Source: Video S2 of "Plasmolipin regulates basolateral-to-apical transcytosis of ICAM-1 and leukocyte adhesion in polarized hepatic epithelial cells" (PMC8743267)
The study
The authors ask how ICAM-1 is distributed between the basolateral surface and the apical surface of polarized human hepatic HepG2 cells, which form bile canaliculus-like lumens between neighbours. They test whether plasmolipin (PLLP), a MAL-family membrane protein, has a part in ICAM-1 traffic.

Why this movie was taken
It is a live view of both proteins in HepG2 cells stably expressing PLLP-GFP (green). Surface ICAM-1 accessible from the medium was labelled at 4 °C with an antibody and a TexasRed-conjugated F(ab) secondary antibody (red); the cells were then warmed to 37 °C to restart membrane traffic. Colours are inferred from these labels. Single panel, time-lapse confocal microscopy, one frame every 10 min from 0 to 100 min (clock printed). Scale bar 10 µm.

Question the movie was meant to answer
How do the labelled ICAM-1 and the PLLP-GFP compartment each behave over time after warming, in position and shape, and how do they relate to each other?

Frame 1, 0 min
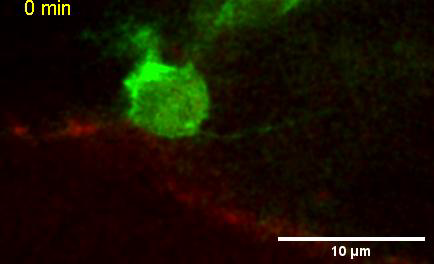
Polarized HepG2 cells split their surface into a basolateral domain, facing medium and neighbours, and an apical domain lining a canaliculus-like lumen sealed by tight junctions. In hepatic cells, basolateral-to-apical transcytosis removes ICAM-1 from the basolateral surface and confines most of it to the canaliculus [PMC11006420], often through subapical endosomes. ICAM-1 binds leukocyte integrins, so its distribution decides how much of it immune cells can reach. PLLP, a four-span membrane protein of the MAL family, is a candidate organizer of this route. Antibody applied in the cold should tag only medium-accessible, basolateral ICAM-1; warming then lets that cohort move.

At time zero the labelled ICAM-1 is still at the cell periphery, in discontinuous patches along what is probably the basolateral border. PLLP-GFP is concentrated in a rounded structure about 5–6 µm across, most likely a canalicular lumen with its apical membrane and closely apposed vesicles, although without an apical marker a large endosomal compartment remains possible. PLLP spreads over its whole face, as if the optical section grazed the lumen wall, and is densest in an irregular cap on one flank, perhaps clustered subapical membranes. A thin PLLP strand runs about 8 µm from the opposite side with no ICAM-1 enrichment along it, so it looks more like a PLLP tubule than a labelled cell–cell contact. The border runs close to the compartment, but the two proteins show little clear overlap beyond a faint ICAM-1 signal inside, the expected starting point for testing transport.

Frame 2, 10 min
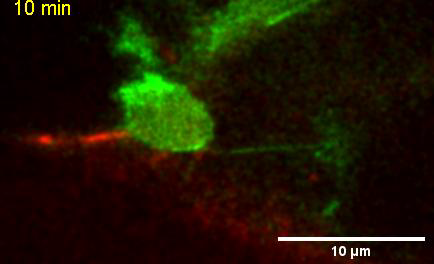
Ten minutes after warming, most of the detectable labelled ICAM-1 is still at the cell border. On one side the patches now form a sharper, brighter line that ends at the edge of the PLLP structure, while the border on the other side looks fainter and more diffuse. ICAM-1 may be moving within the membrane or starting to be internalized, but a small focus shift could produce both changes.

An ICAM-1-bearing contact that ends at the PLLP structure is what a canaliculus between two neighbours would look like, so the lumen reading gains some support. The structure has changed from nearly round to oval, about 7 µm along its long axis, and its dense PLLP cap persists; lumen pressure or cortical actomyosin tension could reshape it. On its far side the PLLP strand is now straighter and clearer, runs about 8 µm to a faint PLLP cluster, and still carries no ICAM-1 enrichment, as a PLLP tubule linking the compartment to other membranes would. The cluster may be vesicles or membrane newly in focus. Faint ICAM-1 signal over the interior, already present at time zero, is about half again as strong; it is weaker in the dense PLLP cap, so it is not PLLP bleed-through, but membrane above or below the lumen could supply it.

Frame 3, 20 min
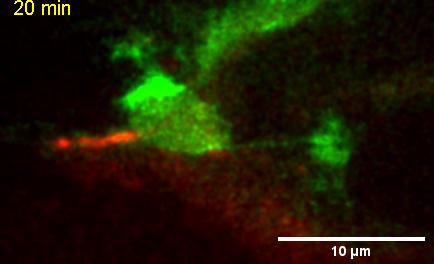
PLLP is becoming more unevenly distributed within its compartment, while labelled ICAM-1 remains mostly at the cell contact. The PLLP cap is now denser and more sharply bounded, while the rest of the structure keeps its PLLP level but has lost its smooth oval outline for an angular one. PLLP membranes may be clustering on one flank as lumen pressure or cortical tension changes, although a different optical slice through the structure could look similar.

The ICAM-1 line is more continuous and still ends at the PLLP edge. Line and edge have both moved about 1 µm toward the far PLLP cluster, which barely moved, so simple stage drift is unlikely; the contact and compartment may be mechanically linked, or an optical section passing through slanting membranes may have moved both outlines together. The cluster has brightened strongly while the PLLP strand still runs to it, perhaps by PLLP delivery along a tubule or by the cluster entering focus.

A small ICAM-1 patch now abuts PLLP where the strand leaves, but faint signal was already there. ICAM-1 over the centre of the compartment is little changed, so entry is not established.

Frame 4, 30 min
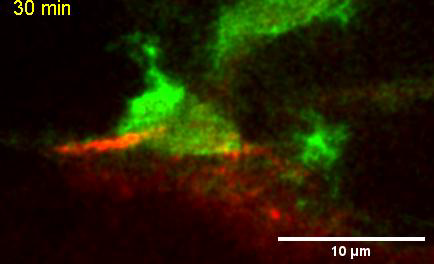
Labelled ICAM-1 now overlaps the edges of the PLLP compartment for the first time with reasonable clarity, and its signal over the compartment itself has risen. The contact line has thickened, and its tapered end reaches about 2 µm past its former end, with mixed signal along that stretch. At the opposite corner, the small ICAM-1 patch has brightened, partly overlaps PLLP and continues outward where the PLLP strand ran, while the strand itself is now hard to separate. Between these two sites ICAM-1 signal has increased by nearly half in the centre of the compartment and nearly doubled in the half away from the contact, with little change in PLLP or in the nearby cytoplasm. ICAM-1 on both sides strengthens the reading of a lumen set into a cell–cell contact.

This could be ICAM-1 entering subapical endosomes that contain PLLP, or the lumen itself. Tight junctions normally restrict lateral spread into apical membrane, but contact membrane passing above or below the lumen could give the same overlap. A bright ICAM-1 spot away from the compartment is probably an endosome or an antibody-clustered surface patch.

The PLLP cap has broadened toward the contact and shows small dark gaps, consistent with packed vesicles or tubules. A thicker PLLP neck now joins it to the cluster beyond the cap, suggesting membrane exchange, though its direction is unresolved.

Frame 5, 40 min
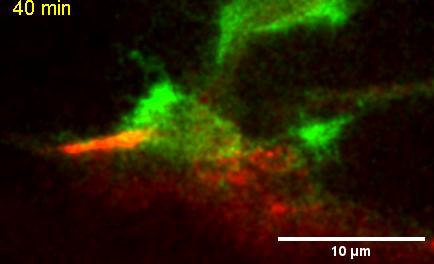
Labelled ICAM-1 now appears as discrete structures on one side of the PLLP compartment while staying concentrated in the contact on the other. Where a small patch and thin outward line lay at 30 min, ICAM-1 now forms several spots and small ring-like patches between the compartment and the separate PLLP cluster beyond it, and the total signal there has grown, so this is more than one patch fragmenting. Endosomes filling from the basolateral membrane would look like this, but antibody-clustered ICAM-1 on a surface seen face-on could too. Most of these structures carry little PLLP, so if they are endosomes they are probably upstream of the PLLP compartment.

The opposite contact line is thicker and brighter, and its inner half shows more mixed signal, yet its faint tapered tip has drawn back by almost 1 µm. That weakens the 30 min hint of inward progress there.

The PLLP cap has narrowed and the neck above it thinned to a faint strand, so that link was transient or has left focus. The separate PLLP cluster has become more compact, with only a faint PLLP strand between it and the compartment corner. The ICAM-1 signal over the compartment's interior has held the level it reached at 30 min without a further gain.

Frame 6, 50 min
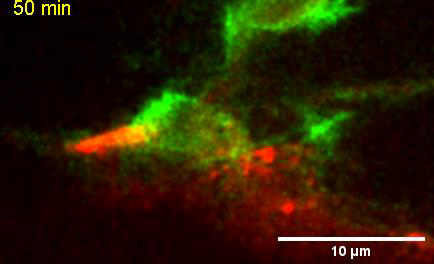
Labelled ICAM-1 is gathering into fewer, brighter structures beside the PLLP compartment. The loose spots and rings at its far corner have given way mainly to one dense patch about 1 µm across, touching the compartment edge, and an isolated ICAM-1 spot further away has become brighter and rounder. Fusion of early endosomes or tighter antibody-driven clustering at the surface could each do this. The dense patch contains little PLLP, so this ICAM-1 has not clearly merged with PLLP membranes.

At the opposite contact, the inner end of the ICAM-1 line is broader and more mixed with PLLP where it meets the cap. Since line and compartment shifted together by about 0.5 µm, like most of the field, this is not inward travel.

The PLLP cap has thinned into a band along one flank, and a fainter, beaded PLLP rim with some ICAM-1 signal marks the far side. A rim around a dimmer centre fits a lumen bordered by apical or subapical membrane, though a focus change could contribute.

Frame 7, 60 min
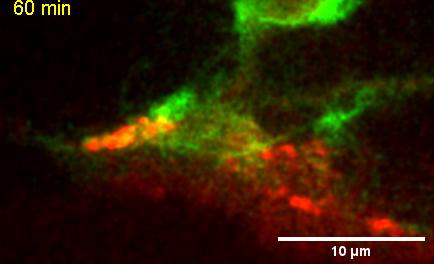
Labelled ICAM-1 is becoming beaded at the contact, while its transfer into the PLLP compartment remains unproven. The smooth contact line is now a row of joined beads with mixed signal along much of its length. ICAM-1 may be clustering in the membrane, perhaps through antibody cross-linking, or collecting in endosomes just beneath it. Line, compartment and neighbouring structures all shifted together by about 1 µm, so this is mainly drift rather than inward travel.

At the opposite corner, the dense ICAM-1 patch is now a spot and a curved piece, so the gathering seen at 50 min did not last. The isolated spot is now an elongated patch, and another bright patch lies further along the same oblique line. That alignment favours a cell border, although tubular endosomes beneath it remain possible.

A thin PLLP strand, faint at 40–50 min, now runs clearly from the lower edge of the compartment through this corner to the separate PLLP cluster, about 4–5 µm beyond. The cluster itself has a thin arm ending in a small ring. Together these look like a PLLP tubule linking the compartment to a tubulovesicular cluster, with no ICAM-1 enrichment along it. The PLLP cap has shrunk, and the compartment's far half looks slightly more mixed, a weak hint of ICAM-1 entry.

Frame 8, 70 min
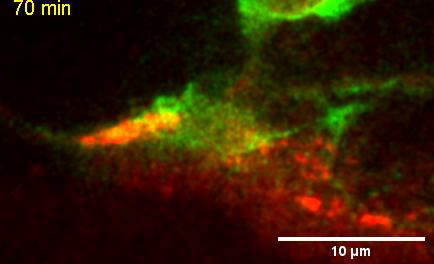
The compartment now carries a distinct PLLP tubule: from the corner opposite the contact a bright, tapering PLLP process extends about 4 µm, most of the way to the separate PLLP cluster, and is stronger than at 60 min. It shows no ICAM-1 enrichment along its length, so it could be apical or subapical membrane being drawn out, or vesicle traffic along a fixed track.

At the contact, labelled ICAM-1 and PLLP overlap most. The ICAM-1 beads have merged back into a nearly continuous band whose inner end reaches about 0.5 µm further along the compartment, with stronger mixed signal. The dense PLLP cap there has faded to an irregular rim with a small spike, while the neighbouring PLLP-rich structure stays bright, so bleaching alone is unlikely. Cap membranes may have dispersed or mixed with ICAM-1-bearing endosomes, but a focus change could stack the two.

Beyond the tubule, the dense ICAM-1 pieces have given way to scattered puncta, consistent with endosomes but not proof of uptake. The two oblique patches persist but are about 1 µm closer together, so they are mobile or growing toward each other. The separate PLLP cluster has lost its ring and become three-armed; one arm descends toward the ICAM-1 puncta, with slight mixing near its tip, suggesting a remodelling tubular endosome or a junction between cell borders.

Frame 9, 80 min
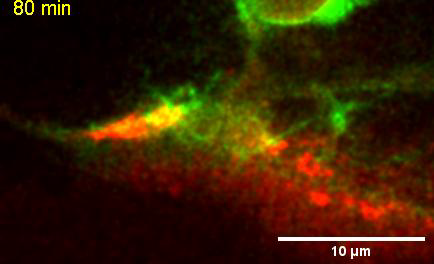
Overlap between labelled ICAM-1 and PLLP has strengthened where the contact meets the compartment. The inner half of the ICAM-1 band is now a compact, brightly mixed patch, while its outer half stays ICAM-1-rich. The band is no longer than before and shifted only slightly, so the change looks more like local PLLP gain or co-clustering than ICAM-1 advancing. Shared subapical endosomes would fit, as would stacked membranes. Faint PLLP loops show in the compartment body and along the broken cap rim, suggesting dispersed vesicles or tubules.

The PLLP tubule at the opposite corner persists, now with a compact PLLP knot at its base and a thinner strand reaching toward the separate cluster. Below it, scattered ICAM-1 puncta have given way to a larger ring-like cluster and a dense patch touching the knot, which gives a small mixed spot. Most of this ICAM-1 remains low in PLLP. The two oblique patches are again about 1 µm closer, and their different displacements rule out drift alone; mobile endosomes or surface clusters sliding along a border both remain possible.

The separate PLLP cluster has condensed into a small, ring-like body with thinner arms, and its descending arm has largely faded, so the slight contact with ICAM-1 did not develop.

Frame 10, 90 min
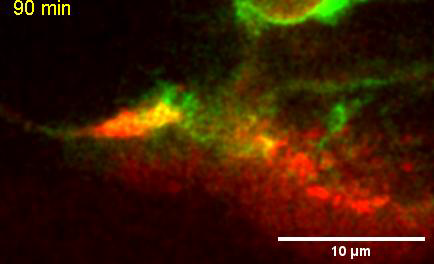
The ICAM-1 and PLLP overlap at the contact persists. Edge overlap began about 60 min ago and the inner band has been PLLP-rich for about 40 min, so it looks like a stable association rather than a passing contact. The mixed inner part of the band stays in place without advancing, as expected if both proteins were held in a shared subapical compartment, although stacked membranes remain possible. PLLP beside it has gathered from broken loops into a small irregular cap, while the compartment body has lost definition, perhaps through dispersal or a focus change.

The PLLP tubule between the opposite corner and the separate cluster is no longer visible; only the knot at its base remains, as if the process had retracted, detached or left the optical section. The mixed spot at this knot is slightly larger as its adjoining ICAM-1 patch shrinks, a weak hint of local transfer that a collapsing tubule could also give. Most ICAM-1 nearby remains low in PLLP. The oblique patches are closer again, by just under 1 µm, with smaller pieces forming a nearly continuous row between them, which favours clusters along a border.

The separate PLLP cluster has opened into a clearer ring, about 1 by 2 µm, like a vacuolar endosome or small lumen. Its descending arm has reappeared among ICAM-1 puncta, without clear mixing.

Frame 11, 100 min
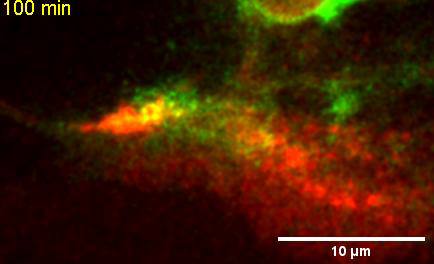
The ICAM-1 and PLLP association at the contact persists to the end of the movie, about 70 min after edge overlap began and 50 min after the inner band became PLLP-rich, but its membranes keep remodelling. The mixed inner part of the band has become granular, with a ring-like piece under 1 µm wide and a few mixed beads, as clustered subapical endosomes might look. Its inner limit has not clearly advanced, and the outer part remains ICAM-1-rich. The PLLP cap beside it has flattened into a diffuse fringe.

At the opposite corner, the compact mixed spot left by the PLLP tubule has spread into a hazier patch, so the 90 min hint of local transfer is not supported. The row of ICAM-1 clusters has broken into smaller pieces among scattered puncta, still mostly low in PLLP. The separate PLLP ring has closed into a fuzzy, short-armed body; since nearby strands also blurred, focus may contribute.

Overall, labelled ICAM-1 changed from border patches to a thick contact band plus clusters and puncta, with a subset associating stably with PLLP. Its signal over the compartment's interior is about three times that at time zero while PLLP there has fallen by roughly a third. That is compatible with transport through a shared compartment and some entry into the lumen region, but in one optical plane it does not demonstrate apical delivery.

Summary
Hepatic cells keep a basolateral surface separate from an apical surface that lines canaliculus-like lumens, and many of their apical proteins, including ICAM-1 [PMC11006420], cross the cell from the basolateral side. Here, cold labelling tagged medium-accessible ICAM-1, and warming allowed that cohort to move. At 0 min, ICAM-1 lay in patches along the cell border, largely separate from a rounded PLLP compartment, probably a lumen with subapical membranes. By 30 min, ICAM-1 formed a line at one contact, overlapped the compartment's edges and had risen over its interior. From 40 min, ICAM-1 at the opposite corner formed rings, clusters and puncta that repeatedly merged and dispersed, consistent with endosomes or antibody-clustered surface patches. Meanwhile PLLP changed from a round body with a dense cap to an angular form (20–30 min), a thin flank band and rim (50 min), then loops and a diffuse fringe (80–100 min). A thin PLLP tubule left the corner opposite the contact: it reached a separate PLLP cluster at 10–20 min, was faint at 30–50 min, became a bright process at 60–80 min and was gone by 90 min. A mixed ICAM-1 and PLLP domain built up at the contact from 30 min, was strong by 50 min and persisted, remodelling, to 100 min.

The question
The movie answers this partly. Labelled ICAM-1 changed from border patches (0 min) to a contact band, about 5–7 µm long, that thickened more than it lengthened, plus separate clusters (40–100 min). The PLLP compartment lost its round outline and dense cap and emitted a tubule with no ICAM-1 enrichment. Their relationship changed from adjacency (0 min) to edge overlap (30 min), then lasting overlap in the inner contact band (50–100 min). ICAM-1 over the compartment's interior roughly tripled, mostly by 30 min, without PLLP rising. Most ICAM-1 clusters at the opposite corner stayed low in PLLP. The overlap fits a shared subapical compartment, but stacked membranes could look the same in one optical plane. Part of the early shape change may be a change of optical section: a companion movie of the same cells and times (Video S1) matches this one closely where they overlap from 60 min, but not at 0–30 min. The movie does not by itself demonstrate internalization, transcytosis or a causal role for PLLP.

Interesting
First, the neighbouring PLLP-rich structure cut off by the field edge is very probably a second canaliculus gaining ICAM-1. Video S1 shows it whole: an elongated lumen about 10 by 5 µm, with a PLLP rim and dense caps, from 0 min onward. Its central ICAM-1 signal rises about fourfold over 100 min, while PLLP there does not rise and ICAM-1 along a nearby strand stays level. Confidence is moderate to high that labelled ICAM-1 accumulates there; whether it is in apical membrane, lumen fluid or subapical vesicles is open. Its apparent rounding in the present view is mainly the optical section reaching it. Z-stacks with an apical marker and single-label controls would test this.

Second, a faint ICAM-1-bearing strand joins the foot of that lumen to the border beside the main compartment. Video S1 shows it from 0 min, so it is a standing connection, perhaps a cell–cell contact, and need not be a channel opened at 80 min. Whether fluid or membrane passes along it is unknown; volumetric imaging, a canalicular dye and photobleaching of one lumen could test it.

Third, in-plane ICAM-1 signal rises about threefold although only a fixed cohort was labelled. Clustering, movement into the focal plane, or concentration from surfaces above and below could explain it, and antibody cross-linking might drive clustering. I am sure of the brightening, not its cause; the band is partly saturated from 30 min, so its later growth is better judged from its width. Monovalent Fab labelling, surface-label stripping and whole-cell intensity measurements would separate these explanations.

